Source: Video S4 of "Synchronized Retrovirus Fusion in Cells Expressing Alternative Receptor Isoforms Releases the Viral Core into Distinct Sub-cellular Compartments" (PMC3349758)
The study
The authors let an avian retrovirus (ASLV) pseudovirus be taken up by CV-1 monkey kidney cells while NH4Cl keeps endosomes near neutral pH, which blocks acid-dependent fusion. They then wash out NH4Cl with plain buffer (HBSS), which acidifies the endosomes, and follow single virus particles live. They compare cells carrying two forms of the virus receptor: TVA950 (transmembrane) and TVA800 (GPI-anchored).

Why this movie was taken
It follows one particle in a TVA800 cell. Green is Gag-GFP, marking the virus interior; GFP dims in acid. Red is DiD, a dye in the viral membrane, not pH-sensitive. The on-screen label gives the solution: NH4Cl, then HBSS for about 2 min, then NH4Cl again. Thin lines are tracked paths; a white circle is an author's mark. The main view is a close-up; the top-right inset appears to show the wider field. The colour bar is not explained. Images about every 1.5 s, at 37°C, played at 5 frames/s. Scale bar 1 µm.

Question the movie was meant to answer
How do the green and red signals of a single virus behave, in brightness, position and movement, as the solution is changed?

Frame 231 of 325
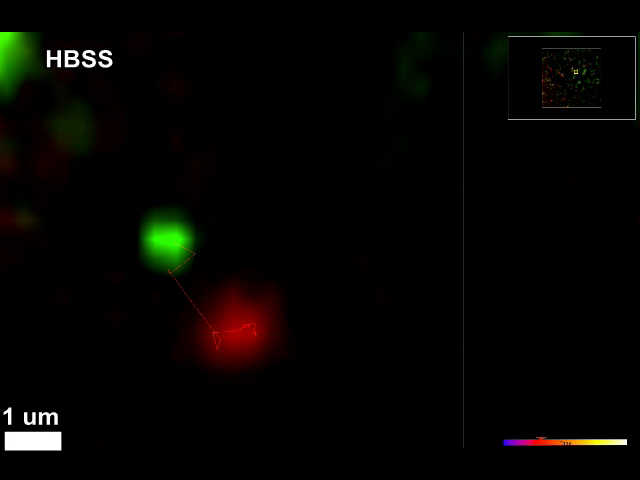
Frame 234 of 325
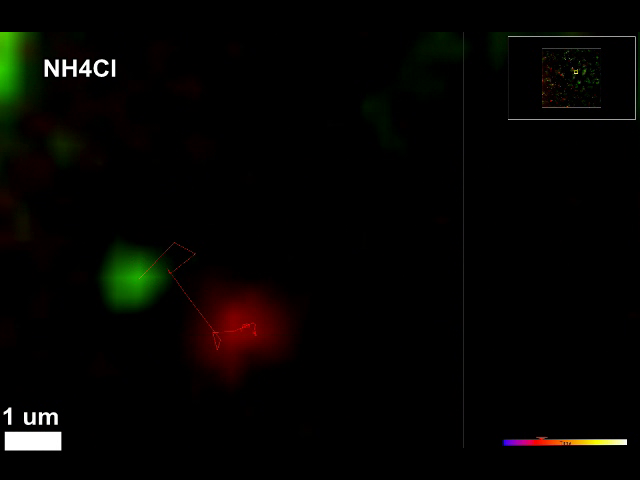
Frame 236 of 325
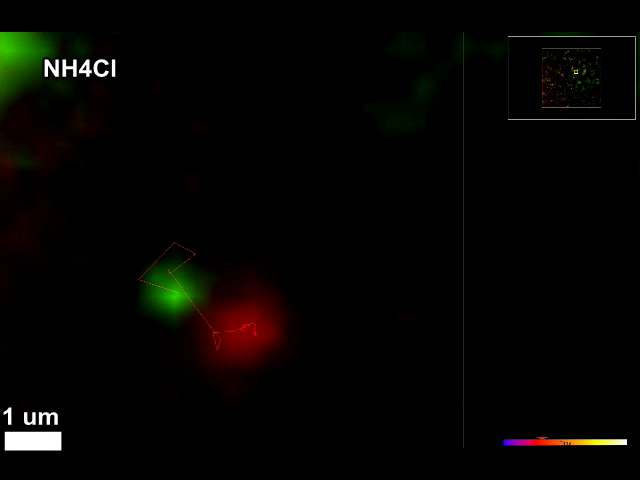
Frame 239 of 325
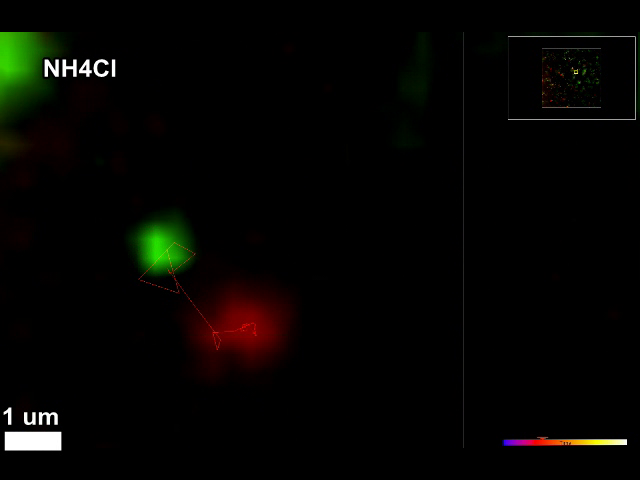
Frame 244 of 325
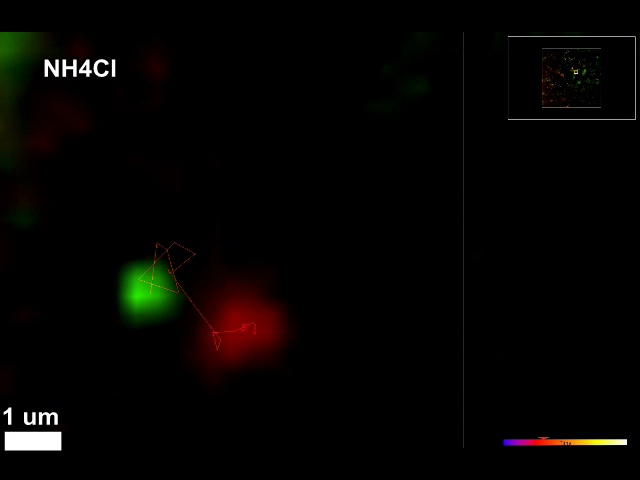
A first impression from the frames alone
The separated core brightens about threefold just before the label returns to NH4Cl. Seen: Gag-GFP is dim at 226, strongly bright and compact at 231 with the HBSS label still on, about a third lower at 234 when the label reads NH4Cl, then bright again. NH4Cl arriving before the label changes would de-quench a core in an acidic compartment. Escape into neutral cytosol a few seconds after separation would look the same, and the brief peak could be focus. The order of these events decides whether release was one step or two (out of the envelope, then out of a compartment).

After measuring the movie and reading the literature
Virus core brightens when NH4Cl returns; label late
In this one movie the freed green virus core brightens about threefold one or two images before the on-screen label changes, most likely because NH4Cl had already returned and the label is a few seconds late; the paper already plots this recovery for the same particle.

The exchange time itself cannot be tested: there is no perfusate dye or log, and inset particles are unresolved. What follows rests on one core in one movie.

The observation is real. After the Gag-GFP core separates at about frame 214 it stays dim for six images (121±15), then rises to 238 at frame 229 and 362 at 231, and stays near 323±37. This is the largest of 125 two-image rises in the movie. The red endosome's peak does not change, which argues against gain or whole-field focus. The dip at 234-236 is within 1.4-2.1 SD of later scatter and is not a separate event.

The lead over the label is small: one or two images, and the label flips in the middle of a duplicated image. Labels also move relative to the cells' response. The steepest fall in diffuse green comes at frame 229 or 231 in 4 of 4 movies, although the NH4Cl label appears anywhere from about 223 to 252. An unfused virus in S1 recovers at frame 227. The core trace overlays Fig 2C at zero lag (r=0.95, 18 eye-read points), and on that clock the switch is drawn at 178 s, the rise is at 182-184 s and the movie's label at 186 s.

Some measurements are less helpful. The core begins to rise one image before the top-left object and haze leave their HBSS ranges. That object jumps more in NH4Cl and is dim again by 241; the haze step here is barely larger than ordinary ones; S1 and S3 haze fall gradually. I therefore use them as support and not proof.

The first reader left two causes open. The solution-driven one is supported (about 90%); escape into neutral cytosol within seconds of the exchange is not excluded (about 5%). Residence in an acidic compartment is an inference: average cytosol should be near pH 7.15 by then, where a core would already be brighter.

The paper reports this. Recovery only after NH4Cl returns is described for nearly all TVA800 separations (n=18), plotted for this particle in Fig 2C and for others in S5 and S6, and explained by two-step release. Fig 1 shows the same jump at about 180 s in particles that stayed with their membrane. The second step is not visible in this movie, since NH4Cl neutralises all compartments.

For anyone reusing the data, the movie shows separation at about 168-176 s, later than the DiD drop in Fig 2C (148-156 s). What is left as new is only the label delay.

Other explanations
Escape into neutral cytosol during HBSS, coinciding with the exchange: about 5%. For: the core rises one image before the other signals. Against: the rise follows the switch drawn in Fig 2C, matches S1 within one image, and the paper reports the same for nearly all TVA800 separations (n=18). After 233 it cannot be tested, because NH4Cl neutralises every compartment.
Focus or axial movement: about 4% for the sustained rise; likely for the 231 versus 234/236 scatter. Red endosome unchanged, but the core moves independently, so single images are not protected.
Gain, splice, saturation: below 1%; red steady, duplication regular, saturation only lowers the ratio.

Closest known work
PMC3349758 (opened; source) is the nearest: same particle, same recovery, same two-step proposal. Left as new: only that this movie's label is a few seconds late, a presentation detail.
PMC4065388 (opened, passages): restates core delivery into vacuoles and temperature-dependent escape; no new test of this event.
PMC3024281 (opened, passages): ASLV quenching and rare (<1%) de-quenching, attributed to recycling or re-entry into neutral compartments; not separated cores in an NH4Cl pulse.
PMC3764215 (opened, passages): flavivirus fusion and nucleocapsid delivery are separate steps by proposed back-fusion, minutes apart; different virus and assay.

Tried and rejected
Inset as wide-field control: no step at the exchange (green sum 76-81 over 226-234, then drifting down); particles not resolved. S2 top-left particle: measurement box missed it, not used. First S1 measurement hit the overlay text/circle, not the virus, redone. Top-left object as a decisive control: rejected, since it makes larger steps in NH4Cl and falls back by 241, though no HBSS rise reached +53 (0 of 57, maximum 43). My earlier wording that neighbour and haze change 'in the same images' as the core is withdrawn: they lag it by one image. Other lags against Fig 2C fit less well. First script failed on an import.

